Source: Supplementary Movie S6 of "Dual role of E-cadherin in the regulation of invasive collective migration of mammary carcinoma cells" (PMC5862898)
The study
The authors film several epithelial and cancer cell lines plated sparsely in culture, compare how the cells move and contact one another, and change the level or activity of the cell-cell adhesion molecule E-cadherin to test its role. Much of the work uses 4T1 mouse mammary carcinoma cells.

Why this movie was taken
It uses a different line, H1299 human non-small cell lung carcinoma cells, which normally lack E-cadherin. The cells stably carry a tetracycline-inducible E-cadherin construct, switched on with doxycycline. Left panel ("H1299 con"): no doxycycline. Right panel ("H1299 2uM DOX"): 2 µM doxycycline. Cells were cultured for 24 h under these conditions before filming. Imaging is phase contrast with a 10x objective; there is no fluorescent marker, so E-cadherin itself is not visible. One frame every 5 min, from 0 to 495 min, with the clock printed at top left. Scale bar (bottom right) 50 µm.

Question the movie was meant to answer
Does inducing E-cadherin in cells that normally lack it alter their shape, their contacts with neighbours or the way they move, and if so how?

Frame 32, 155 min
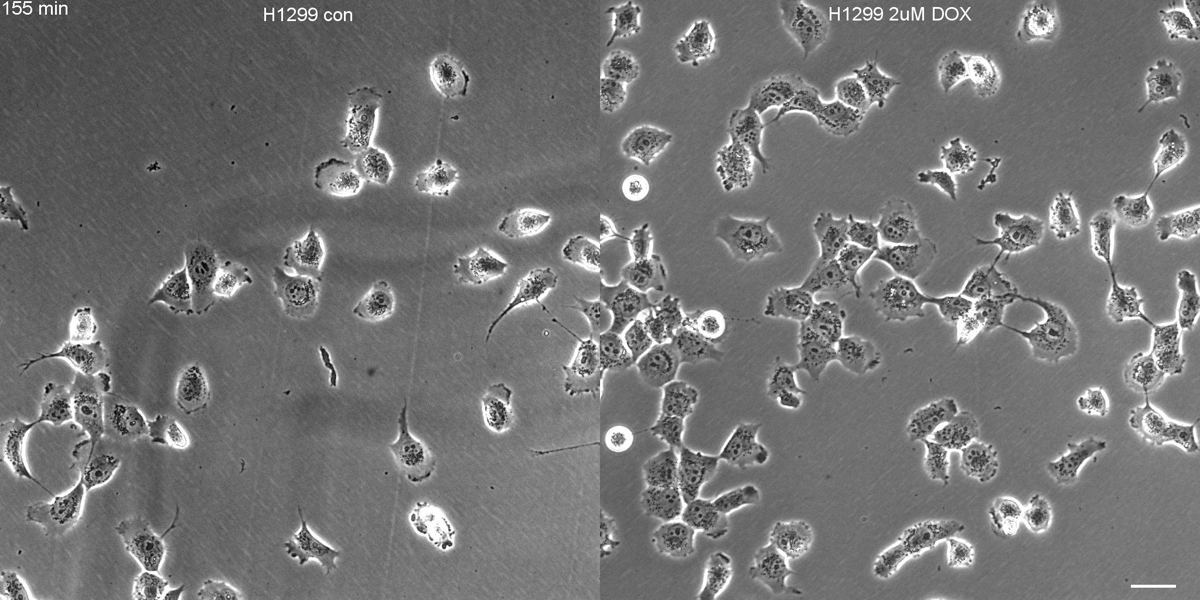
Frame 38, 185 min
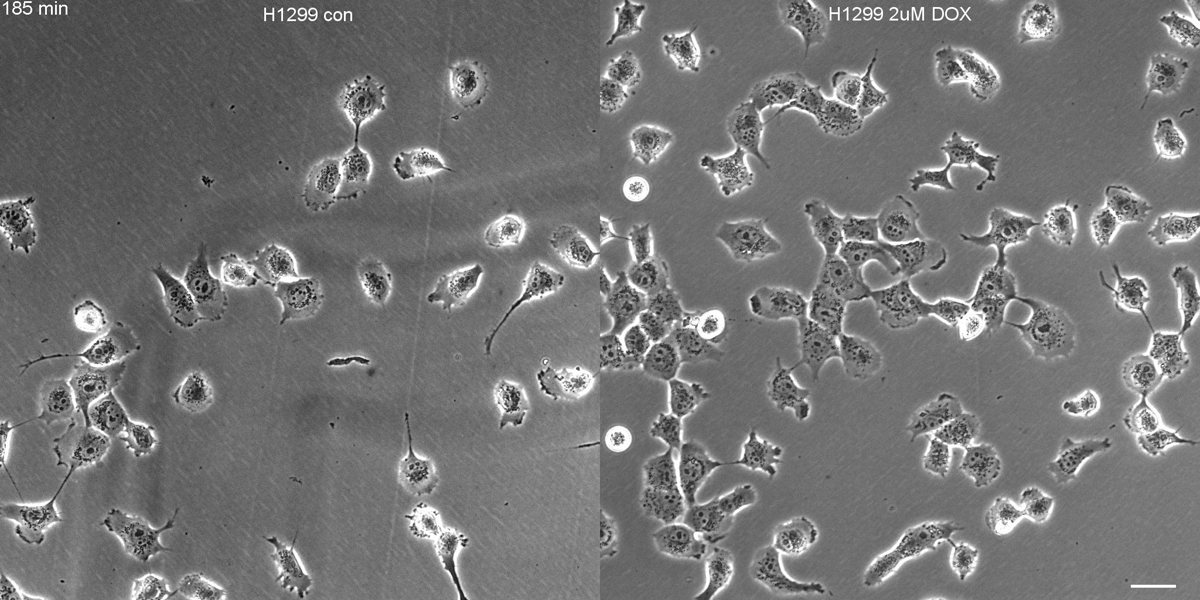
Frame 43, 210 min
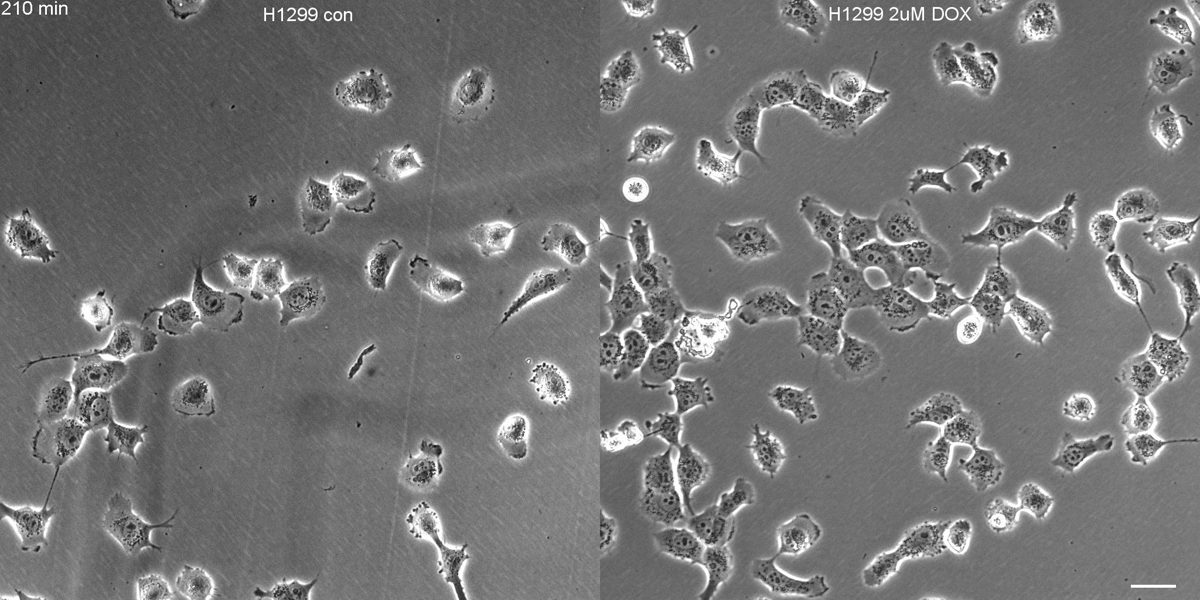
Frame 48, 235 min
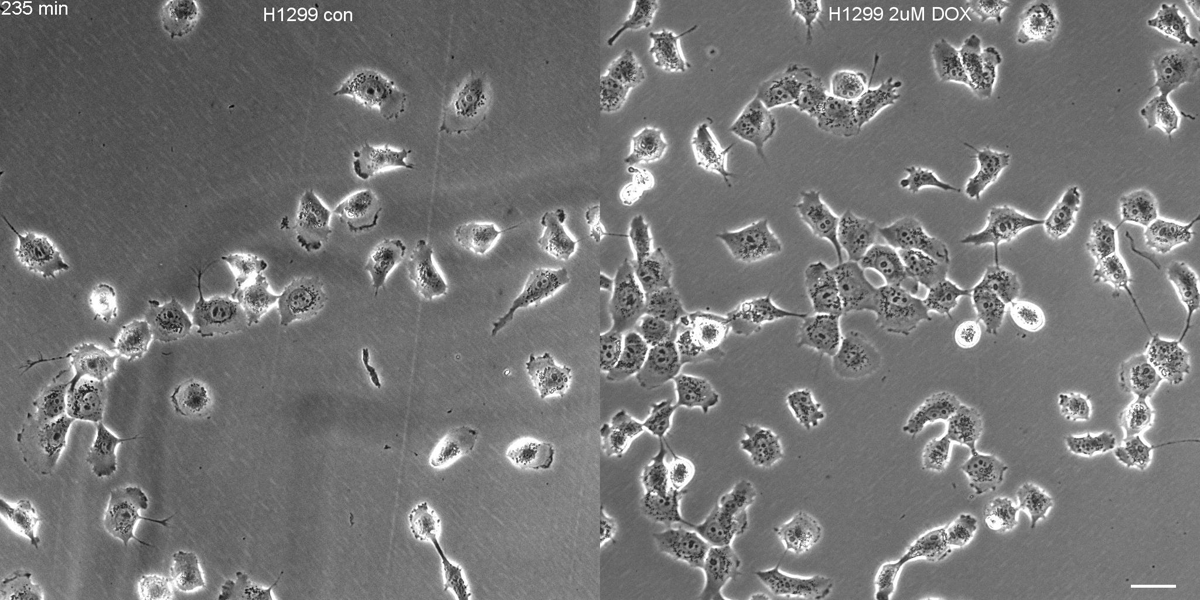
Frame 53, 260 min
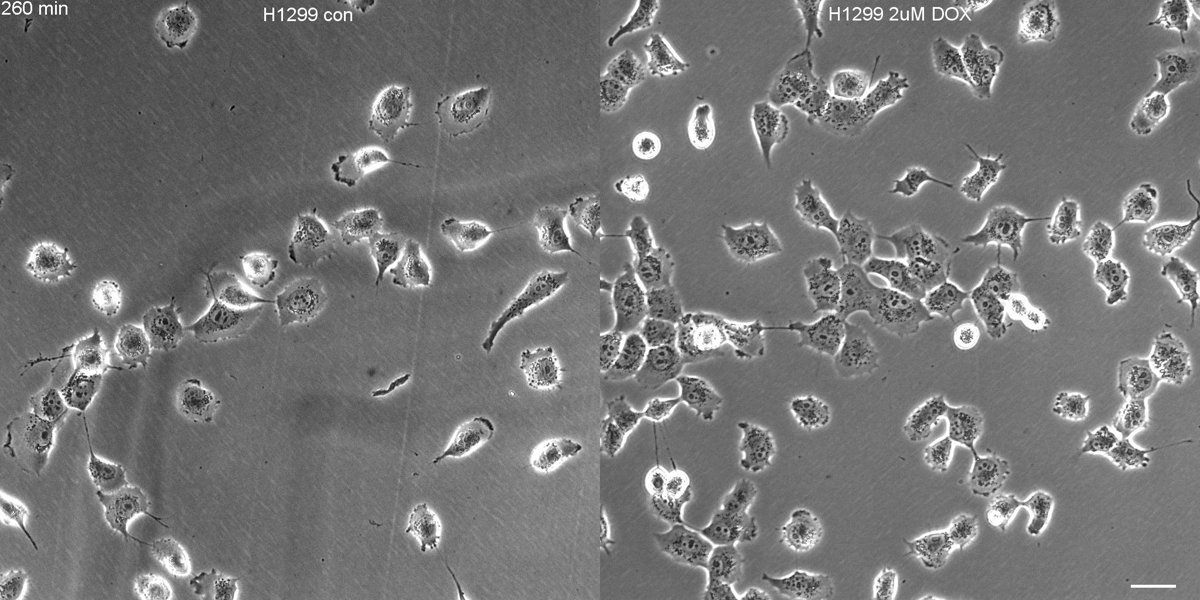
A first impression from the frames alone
A control cell stops travelling once it loses its partner, though it keeps ruffling. Seen: after separation this cell changes outline and moves its dark ruffles from side to side, yet ends close to where it began, within about one cell diameter over more than five hours. Nearby cells that meet others travel, turn and exchange partners. Known: contact inhibition can polarise a cell away from a neighbour. Inference: in sparse H1299 cultures, contact may supply much of the polarity needed for net movement, and a lone cell may ruffle symmetrically and idle. The notes treat contacts mainly as something motility overcomes.

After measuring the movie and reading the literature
An idle cell that was idle before separation
One lung cancer cell that seemed to stop travelling after losing its partner had hardly moved before either, and in none of 31 measured separations of such cells in two films did movement fall by half.

The first reader saw a control H1299 cell idle for over five hours after the neck to its partner broke, and proposed that contact supplies much of the polarity needed for travel. What cannot be tested comes first: phase contrast does not show why this cell is slow, and the change in ruffle symmetry from paired to alone could not be scored.

Half of the observation holds. The neck is gone by frame 32, and the cell then stays within about 33 px (37 µm) of its starting point while ruffles come and go. The panel is steady after frame 11.

The other half fails. The cell did not stop, because it had not been travelling: over 150 paired minutes it strayed at most 6 px, with a median hourly shift of 2 px against 9 px alone. When a neighbour's protrusion came within a few pixels at frames 70-79 it still did not move.

The reader's own refutation test was run. Lone and touching control cells moved equally: 12.7 v 12.3 px in 30 min and 21.6 v 21.9 px in 60 min. In the H1299 panel of S1, lone cells moved farther: 18.4 v 15.3 px, in 14 of 16 time blocks. In 0 of 31 separations did displacement halve; 13 rose by over 4 px, 14 barely changed and 4 fell. One control cell moved 98 px in 90 min just after losing its tethered partner.

Some measurements point the other way. A stricter 60-min filter put touching cells slightly ahead in the control panel (22.0 v 18.9 px, p=0.27) and ahead in the doxycycline panel (8.2 v 4.1 px, p=0.03), the latter not repeated at 30 min. A contact advantage with E-cadherin present therefore stays open. Separating cells are also selected for moving, and windows are not independent.

On ruffling, the lone cell was not unusually symmetric: asymmetry 0.33, within the range of 20 lone episodes, with direction constancy toward the low end at 0.40.

The best reading is ordinary variation: this cell ranks second slowest of 26 lone control episodes. That the slowness is intrinsic is inference. The source paper calls H1299 persistent single-cell migrants and plots a contact advantage only for 4T1 (Fig. S2). Its figure for this experiment, S5, has no displacement data, and Fig. S1 shows spacing only. H1299 motility has been linked to beta-PIX and myosin II.

Verdict: a correct picture of one idle cell, a wrong before-and-after claim, and an interpretation not supported in uninduced H1299 cells in these two films.

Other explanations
1. Loss of contact halts this cell (first reader): about 3%. For: idle afterwards. Against: idle before; 0 of 31 separations halved displacement. 2. Contact helps a minority of uninduced H1299 cells: about 7%. For: 4 of 31 separations fell by over 4 px; mixed windows moved most in one analysis. Against: no lone/contact difference in control, lone faster in S1. 3. The cell is unwell or about to divide, as a separate cause of slowness: about 5%. For: granular and slow. Against: spread, ruffling, no rounding, death or division to frame 100; no marker to test it. 4. Drift or tracking error: under 1%. 5. Partner traction held it still while paired: possible for that phase only, and does not explain idling afterwards; untested.

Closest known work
Nearest opened: PMC5862898 (source): same movie; H1299 called fast single-cell migrants; cluster-over-single speed advantage plotted for 4T1 only. PMC4420597 (opened, passages): H1299 random migration over 180 min at 5-min intervals, velocity and persistence regulated by beta-PIX and myosin II; no contact comparison in the passages read. Abstract or opening only: PMC4552721, neural crest E-to-N-cadherin switch gives repolarisation away from a contact, the kind of mechanism the reader invokes, in other cells. PMC4509518, recalls Abercrombie's fibroblasts slowing with number of contacts, opposite in sign to the claim and in line with S1. PMC1501041, a chemokinetic subpopulation within the H460 lung line. Left as new: nothing established; only one slow cell's record across pairing and separation.

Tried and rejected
Peak-detection segmentation merged or lost cells in clusters, so lone cells were followed by mask centroid and all cells by forward-backward patch tracking. The strict 60-min filter left 17 lone windows per panel and was replaced by the same contact rule at 30 and 60 min; its contrary DOX result is reported. Three S1 separation rows near the caption were dropped, moving p from 0.02 to 0.07. The first ruffle score was too sparse; a mask-edge score replaced it for lone cells only. Its direction agreed with motion in 9 of 9 lone episodes with net >40 px, partly circular because protrusions shift the mask centroid. Asymmetry did not track speed (rho -0.13, p=0.58); direction constancy did (rho 0.46, p=0.04). One combined run returned no output and was split into checks. Side result not pursued: lone DOX cells slower than lone controls (7.7 v 13.8 px per 30 min, p=0.0003); one field per condition.

